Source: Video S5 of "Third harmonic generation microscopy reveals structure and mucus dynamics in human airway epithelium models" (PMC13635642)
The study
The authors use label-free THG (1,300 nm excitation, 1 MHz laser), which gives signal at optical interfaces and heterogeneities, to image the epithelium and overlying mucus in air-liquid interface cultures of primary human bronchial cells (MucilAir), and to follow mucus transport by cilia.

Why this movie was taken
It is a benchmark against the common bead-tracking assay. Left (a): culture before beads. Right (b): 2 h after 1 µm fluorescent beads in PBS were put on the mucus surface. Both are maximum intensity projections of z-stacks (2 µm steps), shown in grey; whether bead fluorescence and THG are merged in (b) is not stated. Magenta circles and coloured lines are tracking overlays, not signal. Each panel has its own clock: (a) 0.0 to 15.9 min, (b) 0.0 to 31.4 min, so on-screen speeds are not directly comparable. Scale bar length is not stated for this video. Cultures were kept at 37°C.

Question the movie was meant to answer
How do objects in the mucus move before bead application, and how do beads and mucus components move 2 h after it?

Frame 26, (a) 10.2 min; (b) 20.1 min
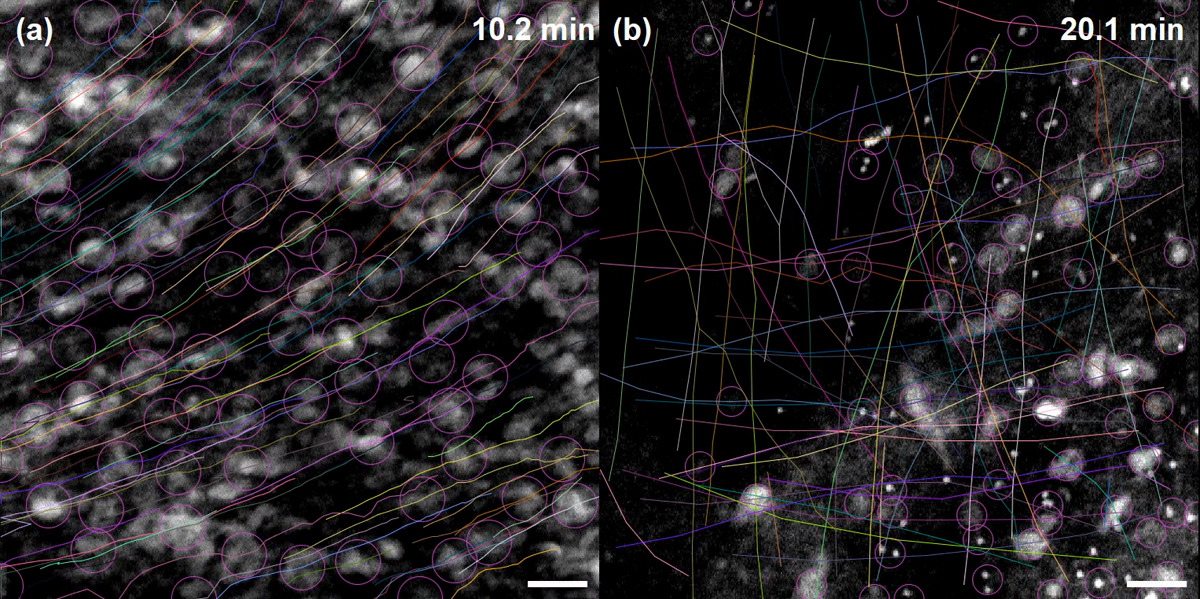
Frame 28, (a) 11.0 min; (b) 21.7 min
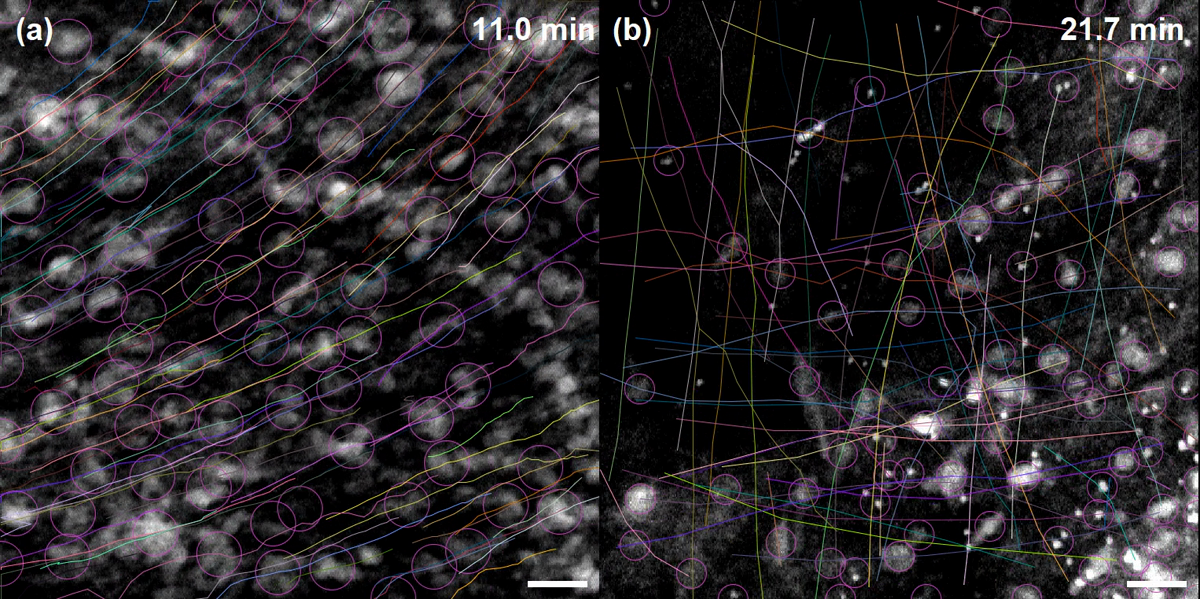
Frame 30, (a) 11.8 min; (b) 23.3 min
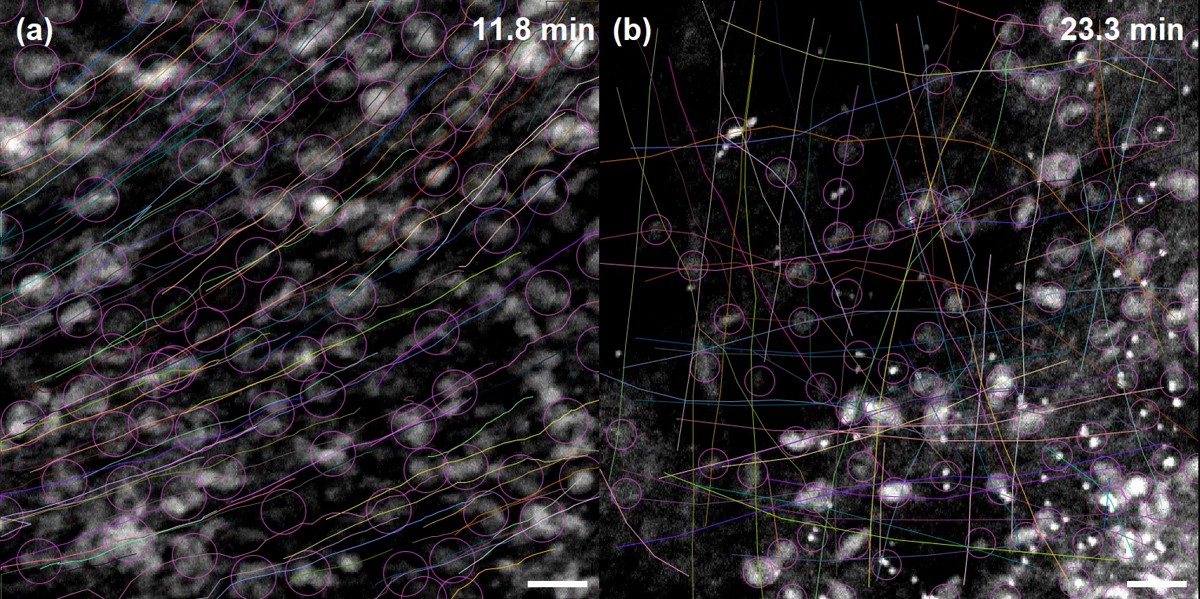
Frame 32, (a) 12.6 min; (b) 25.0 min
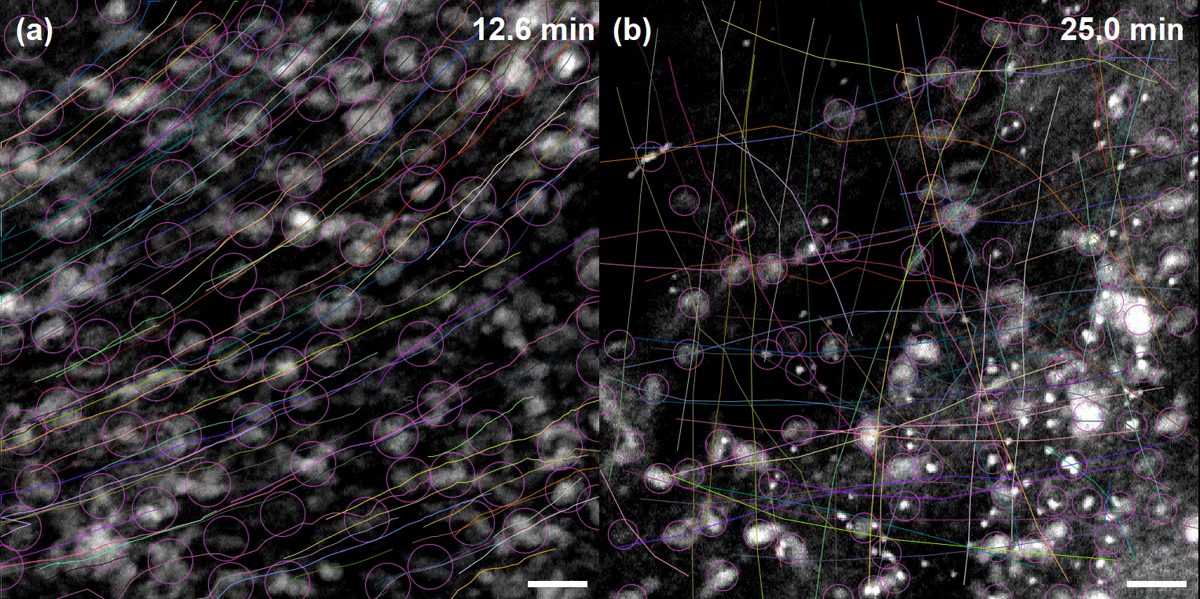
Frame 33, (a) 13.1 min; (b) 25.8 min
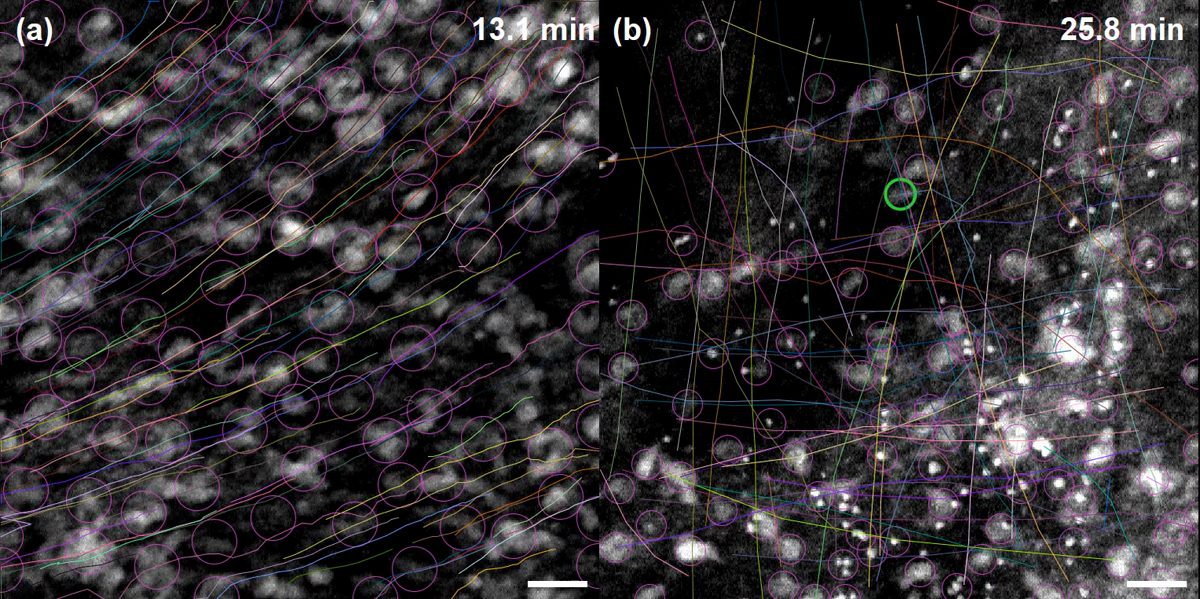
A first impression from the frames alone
A nearly bead-only current crosses the native mucus stream and is gradually dragged toward it. Seen: from about 17 min many single beads move on a different course through an area where native bodies and clumps travel sideways. They cross at nearly right angles at first and at about 55 degrees later, while their speed rises from about 0.4 to about 0.9 scale bars per 0.8 min. Early in the record both currents carried both cargo types, so the segregation develops within the movie. Inference: beads occupy another height, perhaps residual PBS above the gel or liquid below it, weakly coupled by viscosity. This matters for the benchmark: bead tracks can report a layer that is not the mucus.

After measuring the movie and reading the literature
Beads and native mucus mostly take different courses
In one field of cultured airway mucus, two hours after tiny beads in saline were dripped on, 164 of 226 followed bead paths ran on a separate course from the sideways stream that carried 33 of 40 native mucus bodies, but the beads were not clearly being pulled along by that mucus and their height was not measured.

Airway mucus clearance is often measured by putting small beads on a culture and following them. This movie lets beads and the mucus's own debris be compared in one field.

What cannot be tested comes first: the video is a projection without height, and only one 2 h bead movie is supplied.

The two courses are real. After removing the coloured overlays I detected beads and bodies separately and required four-frame constant-velocity tracks. From about 17 to 28 min, 164 of 226 bead fragments belong to a current moving upward and increasingly leftward, while 33 of 40 bead-free native fragments move left and slightly down. A shifted-frame null gives almost none. The angle narrows from about 95 to 56 degrees, with few body tracks per bin. Individual beads followed for 8 to 15 steps turn this way, and mean velocity rises from 0.31 to 0.86 bar per frame, as the first reader estimated.

Three results narrow the claim. First, 62 bead fragments do move leftward, so the split is a majority, not a rule. Second, segregation did not develop during the movie: the early slow stream already held 292 bead to 6 native fragments, against 164 to 7 later, and faint native bodies ride with beads at frames 23-26. Test bodies added to the late frames were often missed, so faint native cargo may be undercounted. Third, beads and bodies meet within 12 µm only in frames 30-33, in 10 pairs. Earlier, the streams could lie side by side.

Drag toward the mucus is not supported. Drag should shrink bead motion perpendicular to the mucus; it grew from 17 to 37 px per frame. Local body count had no effect on leftward velocity once time and position were controlled, whereas position did. Against my reading, body speed rose by about a quarter over the same period, so delayed coupling is not excluded. A flow that changes in space and time fits better, by inference.

The likeliest cause is that the projection overlays parcels or layers with different flow. Both cargo types occur in both streams in unequal shares, which favours this over slip of beads through mucus. At 20 h beads and bodies share one course, and in untreated mucus all heights appear to go one way.

The source paper already reports multidirectional motion at 2 h, blames the application, and warns that 1 µm beads may move independently of mucus; Figure S8 adds no velocities. The nearest other result is in pig trachea, where beads and mucus bundles move separately at different speeds. What is left is a difference in direction, in one field.

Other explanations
1. Viscous drag by the mucus (first reader), about 20%. For: leftward velocity rises in time, -3.26±0.05 px per frame; body speed also rises, from about 57 (n=6) to 71 px/frame (n=9), so delayed coupling is not excluded. Against: upward velocity, opposite to the bodies' slight downward course, doubles; no effect of local bodies on leftward velocity, and slightly more upward velocity near more bodies (-0.23±0.09), the wrong sign for drag.
2. Side-by-side parcels at one height, about 25% for f22-29. For: no close meetings then. Against: 10 close pairs in f30-33.
3. Small beads slipping through mucus at the same height, about 10%. For: the paper says beads of 1 µm or less may move independently. Against: natives ride with beads, and 62 bead fragments move leftward.
4. Mislinking, under 3%: null near zero, single beads followed 8-15 steps.
5. Stage drift or z-scan timing, under 3%: a rigid shift cannot give two velocities in one frame; Figure S8 shows only shape skew.
6. Missed faint bodies in haze: real; affects 'bead-only', not the two courses.

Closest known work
Nearest: PMC5596833 (opened passages): on pig trachea, 40 nm beads do not label mucus bundles and move about 1 mm/min against 0.3; bundles move 'slower and separately' from surface liquid. Same: added beads and native mucus move separately. Differs: a speed difference in a glandular explant. Left as new here: a difference of direction in one culture field, with its angle narrowing in time.
PMC8620232 (opened passages): beads ride thin mucus threads, thicker assemblies move slower. Same kind; no crossing courses in the passages read.
PMC13345036 (opened passages; preprint): 6 µm particles clear independently of mucus strands, 102 µm ones need them. Same kind; particle size, not direction.
PMC13635642 (source, opened): multidirectional motion and small-bead independence, not the split.
PMC5799192, PMC7242329, PMC4975472 (search hits only): swirls and cilia-flow ordering, a possible source of curved flow.

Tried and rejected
First body detector picked up bead clumps; replaced by opening and a bead-free test. Loose body tracks after f29 had nulls of 4-21 per frame; discarded. Velocity-space map gave no output. The narrow leftward window (16 beads : 40 bodies; Fisher test) missed most leftward beads and mixed criteria; replaced by a check and the p value dropped. Raw correlation of leftward velocity with body count (rho -0.26) vanished after controlling for time and position. Haze: no correlation with leftward velocity (rho -0.01), weak with vertical velocity (rho 0.16, slower upward in haze), not controlled for position.

